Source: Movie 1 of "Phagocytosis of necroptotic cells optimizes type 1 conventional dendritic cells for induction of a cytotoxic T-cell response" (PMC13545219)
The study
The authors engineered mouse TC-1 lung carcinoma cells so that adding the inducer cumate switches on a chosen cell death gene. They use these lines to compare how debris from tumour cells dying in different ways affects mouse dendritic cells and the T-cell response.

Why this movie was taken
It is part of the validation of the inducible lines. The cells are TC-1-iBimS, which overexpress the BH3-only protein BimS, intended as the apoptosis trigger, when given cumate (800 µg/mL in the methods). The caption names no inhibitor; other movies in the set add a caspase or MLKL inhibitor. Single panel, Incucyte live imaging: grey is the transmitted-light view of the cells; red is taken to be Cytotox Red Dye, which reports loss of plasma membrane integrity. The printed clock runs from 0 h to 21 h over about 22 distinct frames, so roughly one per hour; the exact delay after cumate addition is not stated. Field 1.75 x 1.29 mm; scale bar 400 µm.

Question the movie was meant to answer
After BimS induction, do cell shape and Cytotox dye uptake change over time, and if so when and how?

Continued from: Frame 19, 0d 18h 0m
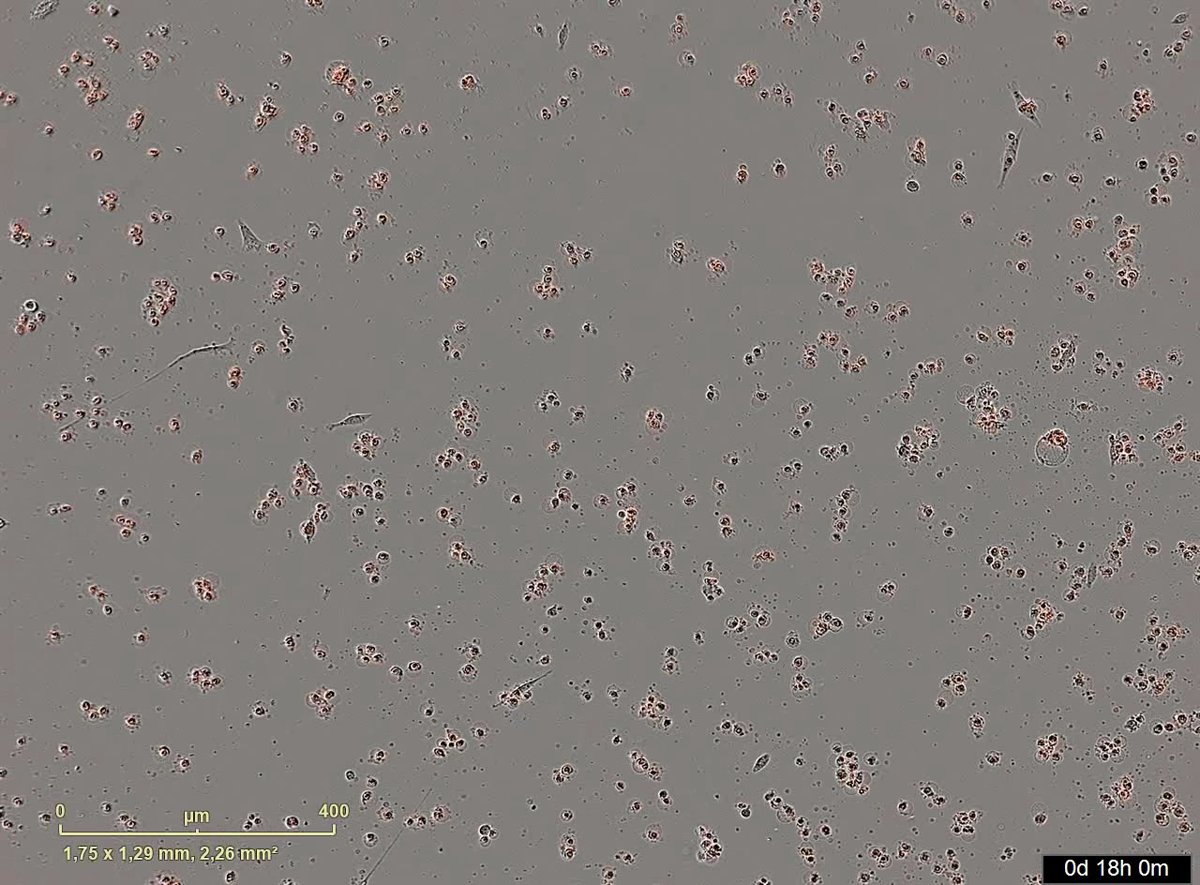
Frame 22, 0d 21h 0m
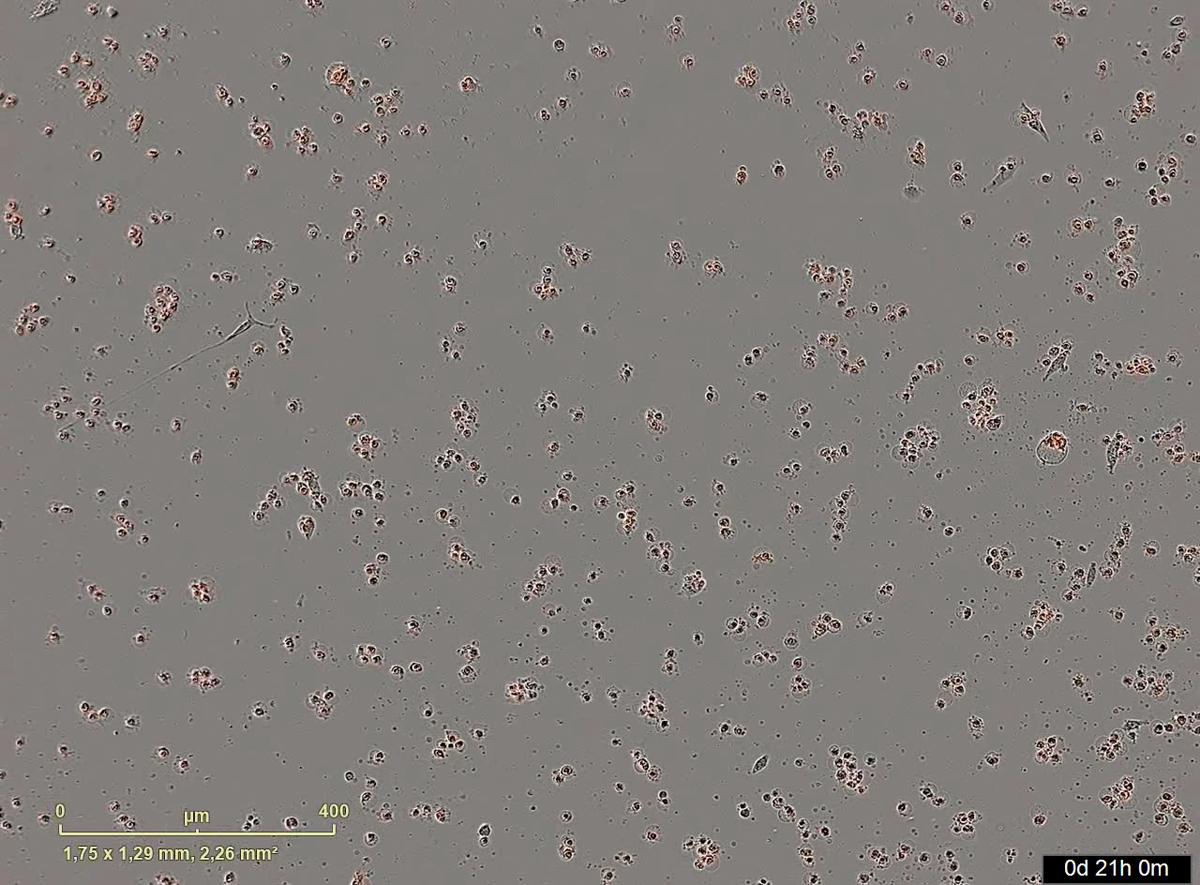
Apoptosis claims several more holdouts, roughly a third of the attached cells left at 18 h, leaving a sparse residue of attached, dye-negative cells. The cell above the long thin one, still functional at 18 h, has contracted and is blebbing by 19 h. A spindle below and to its right collapses over the same hour, and another in the lower centre lasts until 19 h but is a blebbing cluster by 20 h. The top-edge cell that rounded at 17 h takes up Cytotox by about 19 h, so the latest deaths still show a lag of about two hours. The long thin cell survives and has a newly branched end at 21 h. Near the giant corpse, a few elongated cells still extend among dead neighbours. They may have silenced the transgene, express little BimS or have strong BCL-2-family buffering.

The giant corpse's bubble persists, so this membrane lets dye in without visibly bursting, while its stained contents contract slightly and brighten further. Debris persists uncleared. Overall, cells repeatedly lose shape before membrane integrity, supporting apoptosis followed by secondary necrosis. The paper's companion movie of these cells with the pan-caspase inhibitor Q-VD-OPh shows them staying spread and almost free of Cytotox, which supports caspase dependence. Attributing the trigger to BimS still requires an uninduced control.

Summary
Cumate-induced BimS is expected to neutralise pro-survival BCL-2 proteins and help open the mitochondrial outer membrane through BAX/BAK, letting caspases dismantle the cell. At 0 h most TC-1 cells are spread, attached and Cytotox-negative. By 3 h a first wave has retracted and blebbed, mostly still excluding dye. By 6 h roughly half the spread cells have been lost, and from 8 to 10 h Cytotox-positive corpses become common as plasma membranes fail. Between 10 and 21 h scattered holdouts die one by one, each remaining spread for hours and then collapsing within about an hour. This pattern fits a variable wait for a mitochondrial threshold followed by rapid execution. A giant flat cell contracts by 5 h, swells a clear bubble from 6 to 8 h and then stains in its condensed part. Total Cytotox signal is highest at 12 h and falls by more than half by 21 h as older corpses dim. At 21 h about ten attached, dye-negative cells remain among corpses and small bodies, which persist with no phagocytes added.

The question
Yes, both change, and the movie answers the descriptive question clearly. Shape changes first: rounding and blebbing are evident by 3 h, widespread at 6 h and nearly universal by 15 to 21 h. Cytotox uptake follows, scattered at 3 to 6 h, half of its maximum at about 8 h and highest at 12 h. Across the population, the spread-cell count halves about two hours before Cytotox reaches half its maximum. In followed cells the lag ranges from about an hour or less to two or three hours; the cluster beside the giant cell (7, 8 and 10 h) shows it best. This supports apoptosis followed by secondary necrosis. Companion movies support the mechanism: with Q-VD-OPh these cells stay spread and near baseline for Cytotox, while with the MLKL inhibitor they still bleb, die and stain, though more slowly and with many spread cells left at 21 h. Caspases therefore appear necessary and MLKL does not. No movie shows uninduced cells, so the role of BimS itself is not isolated, and the unstated cumate delay leaves absolute timing unknown.

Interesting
1. A long thin survivor at the left stays dye-negative and reaches roughly 300 µm by 21 h, with a branched end and a tail fixed in place since 18 h. It could lack BimS, buffer it strongly, or live with sublethal caspase activity that impairs tail retraction. Long and branched cells also appear under Q-VD-OPh, so the shape need not involve caspases. Its survival to 21 h is clear; the cause is a guess. Test with a BimS-linked reporter, a live caspase sensor and re-induction of recovered survivors.

2. The giant cell and other large cells leave small particles over their former footprints, resembling the ROCK1-dependent "footprint of death" vesicles of other adherent cells [PMC12528690]. The giant bubble stops growing as Cytotox strengthens, then lasts to the end. The plateau may mean that leakage ended osmotic swelling. In pyroptotic macrophages, ballooned membranes persist when NINJ1 is absent or blocked [PMC9754625], so weak NINJ1 action is one possibility. I am moderately confident about the vesicles, less so about the bubble. Test with membrane and annexin V labels, size-graded dextrans, and gasdermin E or NINJ1 knockout.

3. Cytotox dims in most older corpses, so endpoint signal undercounts death and corpse age may alter the debris given to dendritic cells. Corpses also dim in the RIPK3-line movie, so fading is not specific to apoptosis, and bleaching or another imaging change could contribute. Focus is an unlikely main cause, because the transmitted-light detail stays sharp. Yet the giant corpse's condensed part nearly doubles in peak stain between 12 and 21 h, which a uniform loss cannot explain. The dimming is clear; its cause is not. Test with varied exposure, late dye addition and DNA release assays.

